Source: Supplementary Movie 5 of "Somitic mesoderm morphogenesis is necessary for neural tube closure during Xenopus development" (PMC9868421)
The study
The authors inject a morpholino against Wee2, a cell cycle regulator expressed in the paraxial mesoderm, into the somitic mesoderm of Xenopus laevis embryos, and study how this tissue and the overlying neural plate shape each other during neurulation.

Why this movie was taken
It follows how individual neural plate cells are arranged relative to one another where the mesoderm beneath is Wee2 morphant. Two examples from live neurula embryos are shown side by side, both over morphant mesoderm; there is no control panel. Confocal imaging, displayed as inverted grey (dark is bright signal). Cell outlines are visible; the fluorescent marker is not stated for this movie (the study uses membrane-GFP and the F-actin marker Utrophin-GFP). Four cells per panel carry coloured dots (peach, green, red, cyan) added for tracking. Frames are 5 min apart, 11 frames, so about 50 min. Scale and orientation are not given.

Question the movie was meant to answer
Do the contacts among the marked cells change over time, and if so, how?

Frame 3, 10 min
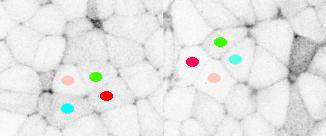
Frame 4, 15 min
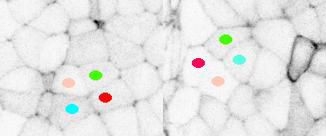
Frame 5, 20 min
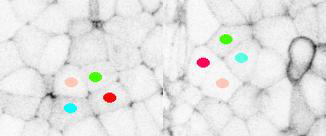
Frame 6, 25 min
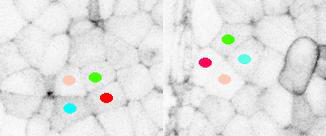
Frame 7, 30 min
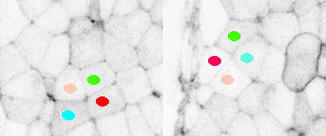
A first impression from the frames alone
Adjacent labelled cells seem to run the same cortical programme one after another: signal across the face, then a continuous ring. Seen: the first cell has a grainy face at 10 min, a ring by 15 min and expands at 25 min. Its lateral neighbour has a grey face and thickened shared border at 25 min and a sharp ring by about 30-40 min. The cell below keeps a diffuse face signal until it gains an outline at 40 min. The notes follow mainly the first cell. Inference: a shape or cortical state may pass from cell to cell mechanically or by a signal such as calcium, or the cells may be sisters with similar timing. A tilted focal plane sweeping across the group is the main alternative.

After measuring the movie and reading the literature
One actin pulse, no proven cell-to-cell relay
In a frog embryo's neural plate one cell shows a five-minute burst of actin across its face and then a bright ring, but neither of its two labelled neighbours goes through the same steps in the same order, so the movie gives no good evidence that the change passes from cell to cell.

Neural plate cells narrow their outer faces by bursts of actin and myosin. The first reader proposed that three touching cells run one programme in turn: signal over the face, then a ring. Only 1 of the 3 does so clearly, and a relay cannot be tested properly here: there is one pair, no z-stack, no calcium reporter, no lineage label and no nuclear marker.

The right-hand embryo is the one in Supplementary Movie 4; five times 5 min apart register at 0.85-0.93. Fig. 5D identifies the marker as Utrophin-GFP. This gives 30 s resolution for the first 20 min.

The first cell is real. Its face signal doubles, peaks at 10-10.5 min and is lost by 15 min, while 2 of 2 plain cells stay flat. Its area falls by about a third at the peak, then widens to 2.8 times the minimum. Its rim was already bright; the ring stands out mainly because the face clears.

The neighbours differ. The lateral one had a saturated border at 4.5 min, before the first cell's pulse, and a light face at 12-17 min; its face rose from about 16-18 min and it was outlined by 30-40 min. It is cut by the frame edge. The wedge cell had no measured peak, was outlined in one frame at 40 min and diffuse again at 45 min. Two other ringed cells in Movie 4 lack a clear preceding pulse.

The first reader's main alternative was a sweeping focal plane. I tested focus with a blur control. Neighbours stayed equally sharp for 20 min, and the vertex and both bands in the main movie showed no decline. So depth does not easily explain the early pulse. It remains possible later, where the lateral field changes (correlation 0.22 and 0.14, against 0.81 and 0.77 medially). Rounding for division is about as likely for the late smooth oval: a faint transverse line appears at 40 min, and chick neural cells constrict before anaphase and then re-dilate. Simple loss of an unheld constriction is the third option. None is shown.

The source paper reports and plots contraction pulses over morphant mesoderm without lasting area loss; its figure of this panel crops the cell out, and Fig. 4 shows no such sequence. The group's 2022 paper describes the contractions as asynchronous, and one-after-another constriction is an open question elsewhere. What is new is one unannotated cell of a known kind. Interest is low.

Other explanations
1. Tilted plane explains everything, including the focal pulse (about 0.1): against, plain neighbours flat (2 of 2), outlines as sharp throughout, and the cell contracts. For the late frames alone it stays open.
2. Mitotic rounding after constriction (about 0.35 for the late shape of the focal cell, as above): smooth oval, faint transverse line at 40 min, round smaller outline at 45 min. In chick neuroepithelium mitotic cells constrict to anaphase and re-dilate within 30 min, while mouse midbrain mitotic cells dilate. Against: no nuclear marker, no clear pair of daughters, field changes at 9-11.
3. Relay, mechanical or calcium (about 0.05): for, the lateral neighbour's face rises about 6-8 min after the focal peak. Against, its thick border came first, 1 of 2 neighbours has no peak, one pair only.
4. Sisters with shared timing (about 0.02): no lineage label. High marker level alone could make these cells stand out.
5. Noise or saturation: focal pulse exceeds the 95th percentile excursion at least twofold; saturation limits Movie 4 rims, not the main movie.

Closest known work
Nearest opened: PMC9868421 (source): same marker, tissue and pulses lacking ratchet. Left over after it: one unannotated cell whose pulse is followed by a smooth widening outline, cause untested.
PMC9340557 (passages opened): says Xenopus apical constriction is controlled by calcium transients and asynchronous medial contraction; cites the 2015 report on cell-autonomous calcium flashes, which I could not find in the open library and did not read.
PMC10733383 (passages opened): constricting cells beside expanding neighbours; leaves open whether cells constrict together or one after another. No face-to-ring order in the passages read.
PMC9010020 (passages opened): medial and junctional actin rise as apical area falls in Xenopus neural plate, with heterogeneity between cells. No relay in the passages read.
PMC10570144 (passages opened): chick, constriction up to anaphase then re-dilation; mouse midbrain, mitotic dilation. Supports the division rival; different species.
PMC6633395 (title and abstract opening only): mouse, M-phase apical expansion against apical constriction.

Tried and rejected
My first draft credited depth change with the ring; the sharpness test did not support that for 0-20 min, so it is now one of three untested causes. First registration failed, replaced by the top strip. Watershed mis-split the focal cell at frame 8 and the wedge at frames 1, 2 and 10, and some plain neighbours jump in area: those areas are not used, the wedge frame 10 ratio is supported by eye. The frame 10 focal area (1742) is not used because the field changes. The neighbour's high value at Movie 4 frames 10-15 (145-188) is probably border signal at the image edge; an earlier pulse there is not excluded and would also count against the proposed order. Ring B in Movie 4 has a small early face rise (85 to 103, frames 5-8, falling to about 70 by 13), too small to call a pulse. Movie 7 as the same field: best match 0.56, not accepted.

